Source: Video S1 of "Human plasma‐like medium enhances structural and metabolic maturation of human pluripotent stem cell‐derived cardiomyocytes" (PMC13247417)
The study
The authors make cardiomyocytes from human pluripotent stem cells, grow them from Day 16 to Day 30 of differentiation in different basal media, all with B27 supplement, and compare their gene expression, structure, calcium handling and metabolism. The media are standard RPMI (11.1 mM glucose), RPMI with 5 mM glucose, and human plasma-like medium (HPLM), which also has 5 mM glucose.

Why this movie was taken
It is the representative contractility recording for the RPMI/B27 5 mM glucose group, the glucose-matched comparison for HPLM. Cells are at Day 30. It is a single phase-contrast view with no fluorescent marker; grey levels show cell outlines and texture. The methods give a 20x objective, 50 frames per second and 20 s per recording; the deposited file has many repeated frames, so its playback timing is uncertain. No clock or scale bar is visible. The line (H9, IMR90-4 or WTC11) is not stated for this movie.

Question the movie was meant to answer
Do the cells in this medium contract without stimulation, and if so, how often and how strongly?

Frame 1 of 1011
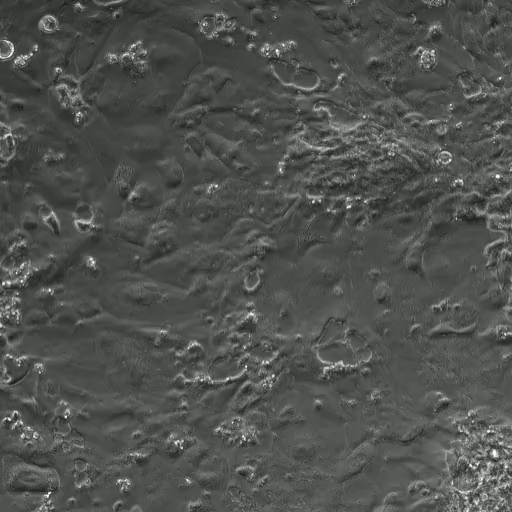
These cardiomyocytes, differentiated from human pluripotent stem cells and now at Day 30, form an attached, uneven culture whose muscle can normally beat without a nerve or pacing electrode. In such immature cells, spontaneous depolarisation, driven by membrane currents and calcium cycling, opens L-type calcium channels; the entering calcium triggers further release from the sarcoplasmic reticulum, troponin binds it, and myosin shortens the sarcomeres. SERCA and sodium-calcium exchange then clear the calcium and the cell relaxes, while gap junctions can carry the impulse to neighbours. Each cycle costs ATP, so the recording asks whether cells kept in RPMI/B27 with 5 mM glucose beat unprompted, how often and how strongly.

Here the cells are spread in a thin, flat sheet interrupted by thicker, ridged patches and a dense granular mound. The ridged patch is probably stacked, partly aligned cardiomyocytes, the likeliest place to see shortening, but phase contrast resolves no sarcomeres and cannot separate muscle from non-myocytes in the flat areas. Smooth-walled clear spaces may be vacuoles or gaps between cells, and the round refractile bodies are probably detached or dying cells. One frame cannot show whether the muscle is resting or contracted, so this is only a positional reference.

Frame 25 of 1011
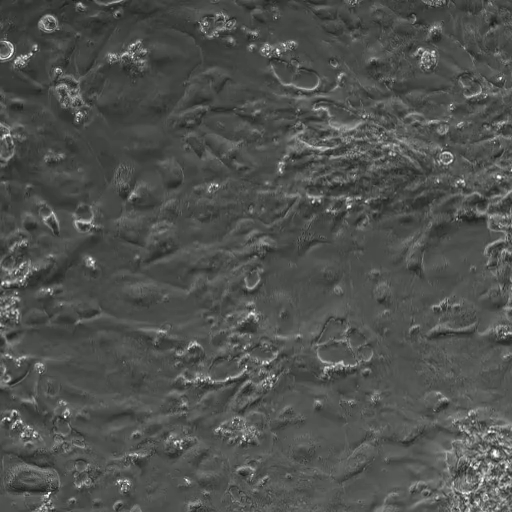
The cardiomyocytes are already contracting and begin to relax before this stretch ends, so the tissue is pulled rather than drifting with the dish. Beside the ridged patch, the round refractile body and its small neighbours shift farther from the patch, by roughly a tenth of the round body's diameter. They are probably carried passively by the sheet beneath them. The granular mound draws its edge inward, then has let part of that movement go by the end. Far-side clusters also shift slightly, in a different direction, while the flattest cells barely move.

Two mechanisms fit the bodies' movement. The patch could be lengthening as calcium is cleared and cross-bridges detach, or cardiomyocytes beyond the bodies could be shortening and pulling the sheet through cell-cell junctions and matrix. The tissue beyond the bodies becomes more compressed while the end of the patch nearest them lengthens, so both probably happen together: one region still pulls as another gives way.

Phase contrast shows displacement, not calcium or force. With the mound already returning, this is good evidence of unprompted contraction, but one incomplete beat gives no rate.

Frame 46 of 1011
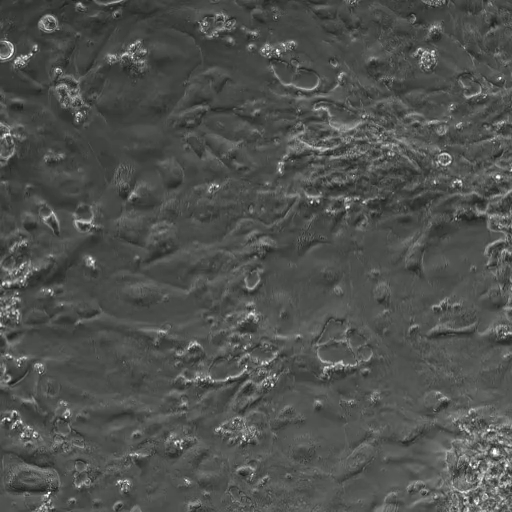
The displaced tissue now returns, so the movement in the previous note looks like one half of a reversible mechanical cycle, as expected of a spontaneous beat. The granular mound finishes first, and the round body with its small neighbours moves back toward the ridged patch a few frames later; then everything stays almost still. The patch edge and the clusters on the far side of the culture return as well. The regions move in different directions and return at different moments, which argues against stage drift and suggests that the load reaches much of the culture, though it is largest at the mound and beside the patch.

The early return followed by a pause favours relaxation: calcium probably fell, cross-bridges detached, and stretched matrix and cell junctions recoiled. The mound and the patch region reach stillness together, which makes a held contraction of the patch less likely. Relaxation is not perfectly synchronous, so the mound's cells may clear calcium sooner, or its thicker tissue may recoil faster. One possible cycle gives no beat rate, and repeated frames make the length of the pause unreliable.

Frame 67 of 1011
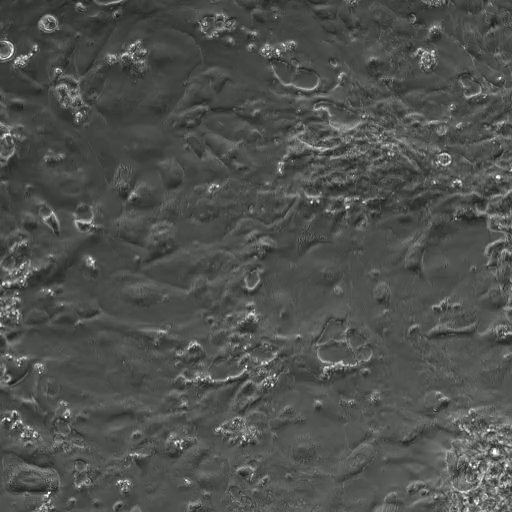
The muscle is mechanically quiet over this interval. The round body beside the ridged patch, its small neighbours and the patch edge all keep the positions they reached after the earlier return, and any remaining differences are no larger than frame-to-frame flicker.

This stillness modestly strengthens the view that the return was relaxation: a cardiac twitch is normally brief, so a position held without further movement is more likely rest than sustained shortening. In resting cardiomyocytes, calcium would be low, with SERCA having refilled the sarcoplasmic reticulum and few cross-bridges attached, while the membrane may be drifting slowly toward its next spontaneous action potential. None of that is visible in phase contrast.

No second cycle has begun, so a beat rate still cannot be given. Repeated frames could also lengthen this apparent pause, so it cannot be read as a true diastolic interval.

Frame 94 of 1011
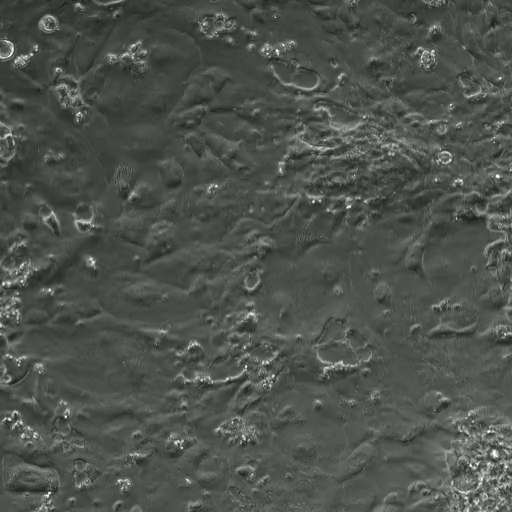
The muscle begins a second stroke after its quiet phase. Movement starts about a third of the way through this interval, near frame 77, and appears within a few frames in the mound, the ridged patch and the clusters across the culture. A start this nearly simultaneous from rest fits an action potential spreading through gap junctions, releasing calcium and engaging cross-bridges, although tension passed through the sheet would also arrive quickly. It supports spontaneous beating, with the earlier return and pause as relaxation and rest.

The order of movement suggests more than one muscle region. The end of the patch nearest the round body first draws inward, shortening by about 1%, so the patch itself probably contains active cardiomyocytes. Then the body and its neighbours move along and away from the patch as the tissue beyond them compresses by about 4%, which favours stronger cardiomyocytes there winning a tug-of-war. The granular mound also closes in on itself, so it is probably contracting muscle rather than a bystander.

The flattest cells shift only slightly and are probably pulled. The stroke has not yet reversed, so a rate must wait for another beat.

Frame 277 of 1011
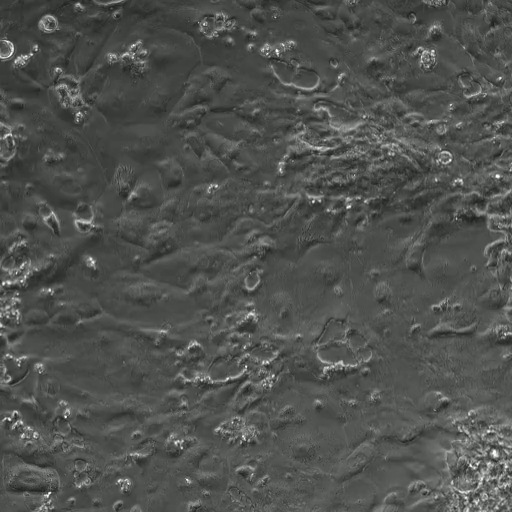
The cardiomyocytes now show a regular unprompted beat. The second stroke finishes, a complete third one follows, and a fourth begins, with onsets near frames 77, 169 and 261, so the interval is 92 frames each time. At the stated 50 frames per second that is about 33 beats per minute, provisional because the playback timing is uncertain.

Each stroke has the same course. The patch shortens briefly, the round body and its neighbours move away from it while the mound draws in, and all then recoil, taking about 53 frames from onset to near rest. About 40 frames of stillness follow, with the body in its near-patch position. That position is therefore rest, when calcium is probably low and the sarcoplasmic reticulum refilled, and the outward position is contraction. The round body travels about one seventh of its own diameter, and strokes match closely in size.

The interval ends early in a stroke, at nearly the same phase and positions as when it began, so the junctions and matrix have recoiled elastically without lasting displacement. Such even timing suggests a stable pacemaker, but whether its clock is membrane current, calcium release or both is not shown.

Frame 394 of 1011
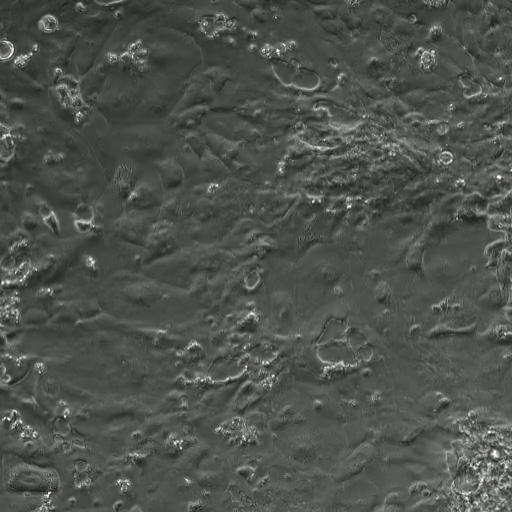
The culture beats once more with unchanged timing and size. The stroke in progress relaxes by about frame 314, the tissue rests for about 40 frames, and a new stroke starts near frame 354, again about 92 frames after the last. The interval ends late in that stroke, when the round body is at its farthest sideways from the ridged patch while the mound has already relaxed part of the way.

That mismatch shows that the regions do not relax together. The end of the patch nearest the body, shortened during most of the stroke, is now longer than at rest, while the tissue beyond the body is still compressed. The patch's cardiomyocytes have probably let go first, so muscle that still holds cross-bridges stretches them. Earlier calcium removal in some cells, shorter action potentials or thicker, stiffer tissue could each explain it.

Clusters on the far side move too, by about a third of the round body's travel and partly in another direction, while the flattest cells hardly move. The patch keeps its outline, so there is no sign of contracture or detachment. Motion alone is no evidence of glucose shortage, since neither ATP nor the other media are shown.

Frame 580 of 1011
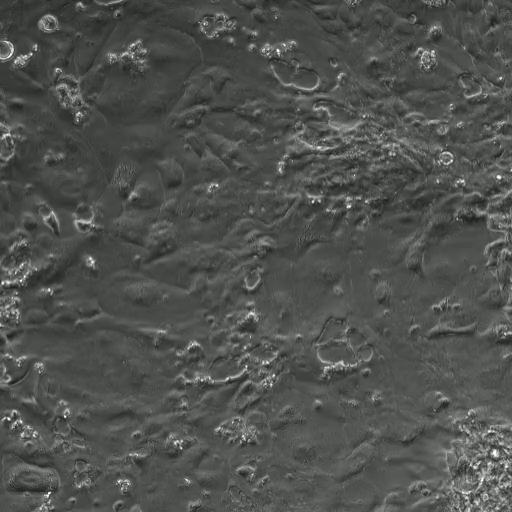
The cardiomyocytes keep the same rhythm, and the tissue is essentially unchanged. The previous stroke relaxes, one complete beat follows from about frame 447, and another starts near frame 539, still about 92 frames apart. The interval closes late in that stroke, at the same phase as it opened, which is why the round body ends close to its starting place.

Between beats the body returns to the ridged patch and stays there for roughly two-fifths of the cycle. All tracked regions are still then, so this hold is diastole rather than slow shortening of the patch. Stroke size stays within a few per cent of earlier beats at both the mound and the body, and relaxation is complete each time. Calcium release and removal, and the ATP supply for myosin and SERCA, are therefore probably holding steady, with no sign of fatigue, arrest or contracture.

The late stroke again shows the patch end stretched while tissue beyond the body is still compressed. Its recurrence makes uneven relaxation a stable property of how these muscle regions are joined, not an irregular beat.

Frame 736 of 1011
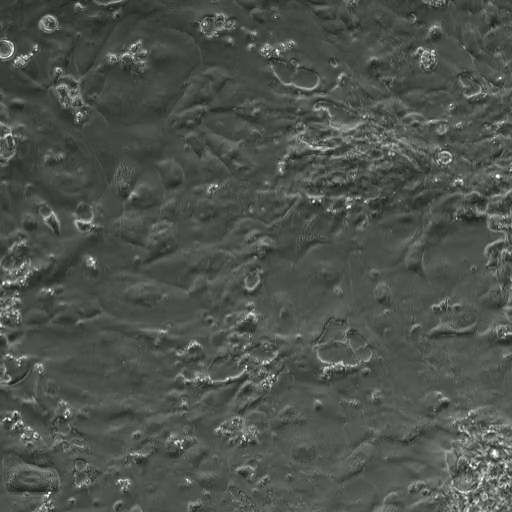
The cardiomyocytes continue at the same pace, relaxing from one stroke, making a complete one from about frame 631 and starting another near frame 723. The round body sits nearer the ridged patch than at frame 580 only because this interval ends early in a stroke, before its main sideways excursion. Resting positions have not changed, so there is no net shortening.

The tissue below the patch also takes part. Early in the stroke the walled clear spaces in the flat sheet shift slightly away from the patch, while the round body moves along its edge in nearly the opposite sense, and they come back during relaxation. Their travel is about a quarter of the body's, but it repeats with each beat. This shows that the load reaches well beyond the patch through cell junctions and matrix. Pulling by the contracting mound is probably part of it, though weak contraction in the sheet cannot be excluded.

With stroke size, rhythm and full relaxation preserved and the patch's attachments intact, calcium cycling and ATP supply are probably still adequate for this work.

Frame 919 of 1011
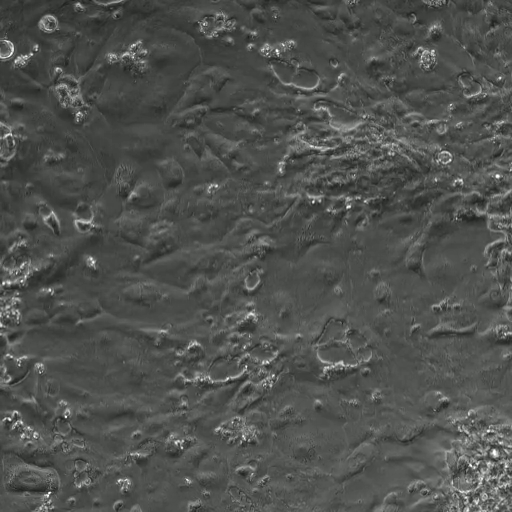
The cardiomyocytes have not changed their mechanical state. The stroke in progress ends, a complete beat follows from about frame 815, and another begins near frame 905, with the interval still close to 92 frames. The round body makes its full outward excursion and returns, about one seventh of its diameter and as large as in earlier beats, and the mound draws in and recoils with it. This cycle is strong evidence of beating by itself, because the stroke far exceeds the tissue's residual motion at rest.

The walled clear spaces again shift early in each stroke and return, supporting the wider spread of tension noted at frame 736. The patch still shortens slightly at first and is stretched late, so the same division of work between regions persists.

The patch keeps its folds and edges, and the neighbouring cells stay attached. With resting positions and stroke size held, there is no sign of progressive shortening, lasting stretch or fatigue. Each load is probably still taken up elastically by junctions and matrix, and calcium is probably being cleared well enough for complete mechanical relaxation before the next beat.

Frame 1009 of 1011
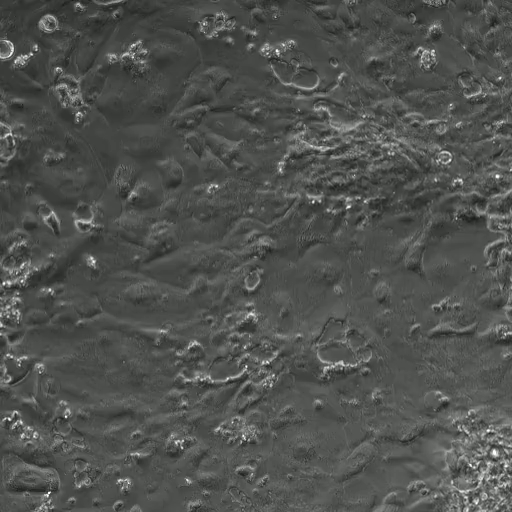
The muscle ends the recording beating as it began. The stroke under way relaxes by about frame 960, the tissue rests, and a further stroke starts near frame 997, so the last frames show the round body moving off again and the mound drawing in, not a return to rest.

Across the movie the cardiomyocytes complete ten beats from rest, with the start and end catching parts of two more. Onsets are about 92 frames apart throughout, and stroke size and resting position hardly vary. Calcium release, cross-bridge cycling and calcium removal probably drive each beat, with junctions and matrix recoiling between strokes. The mound and the tissue beyond the round body shorten most, the ridged patch shortens briefly and is then stretched, and the flat cells are mostly carried.

The answer for 5 mM glucose RPMI/B27 is therefore clear on two points: these cells contract unprompted, and they do so regularly, at about 33 beats per minute if the 50 frames per second applies. Strokes are small but consistent. Their force is not measured, and no metabolic cause or difference from HPLM can be judged from this single view.

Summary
These Day 30 cardiomyocytes beat spontaneously and regularly. The recording opens during a stroke, which has relaxed by about frame 40. Ten complete beats follow, with onsets about 92 frames apart (the first near frame 77, the last near 905), and another begins near frame 997. Each beat takes about 53 frames from onset to near rest, followed by about 40 frames of stillness. Stroke size varies by only a few per cent, and the resting position does not change.

Probably, each action potential admits calcium through L-type channels and releases sarcoplasmic reticulum stores; myosin shortens the sarcomeres; SERCA and sodium-calcium exchange then clear calcium, and matrix and junctions recoil. Shortening appears in several places. The granular mound closes in on itself by about 2%, and the tissue beyond the round body compresses by about 5%. The ridged patch shortens by about 1% early in each beat, then its near end is stretched late in the stroke. The near-patch position of the round body is therefore rest. Flat cells and far-side clusters move less and may be mostly carried.

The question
The movie answers partly. Unprompted contraction is clear: no stimulation is described, and the same reversible displacement recurs throughout the culture. The frequency is one beat per about 92 frames. The 1011 frames fit 20 s at 50 frames per second, which gives roughly 33 beats per minute. Within strokes the tissue changes from one sampled frame to the next, so near-repeats fall mainly in rest, but without original timestamps the conversion stays provisional. Strength is answered only as displacement: the round body travels about one seventh of its diameter, the mound's edge slightly more, and the flattest cells very little. The companion HPLM view (Video S2) also beats regularly, once per about 106 frames, or about 28 beats per minute on the same assumption. One field per medium cannot establish a medium effect, and displacement is not force.

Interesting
1. Movement starts within a few frames across the field, yet regions shorten in different places and directions. A shared electrical impulse driving separate contractile sites is the simplest explanation. In the calcium recording from the same medium (Video S3), calcium rises almost together across most of that field, which supports coupling in this culture type. Confidence is moderate, since tension also spreads quickly. Voltage or calcium imaging here, with gap-junction block or a cut between sites, would test it.

2. The rhythm is steady here, with intervals constant within the sampling. A single dominant pacemaker could explain this. The calcium recording has less even intervals, so steadiness may belong to this field rather than the medium. Membrane and calcium clocks probably act together: in stem cell-derived ventricular cells, beating depends on L-type channels and sodium-calcium exchange and is modulated by sarcoplasmic reticulum release (PMC6042741). If block and ryanodine, applied separately and together, would show how much each contributes.

3. Relaxation is uneven. The mound spends about 26 frames beyond half its stroke, the round body about 40, and the patch lets go before the tissue beyond it. Slow calcium removal is known in such cells (PMC4586503) and may differ between regions; unequal stiffness or action-potential length could do the same. Confidence is high for the delay and low for its cause. Simultaneous calcium imaging and traction-force recording, with and without SERCA inhibition, would distinguish these.

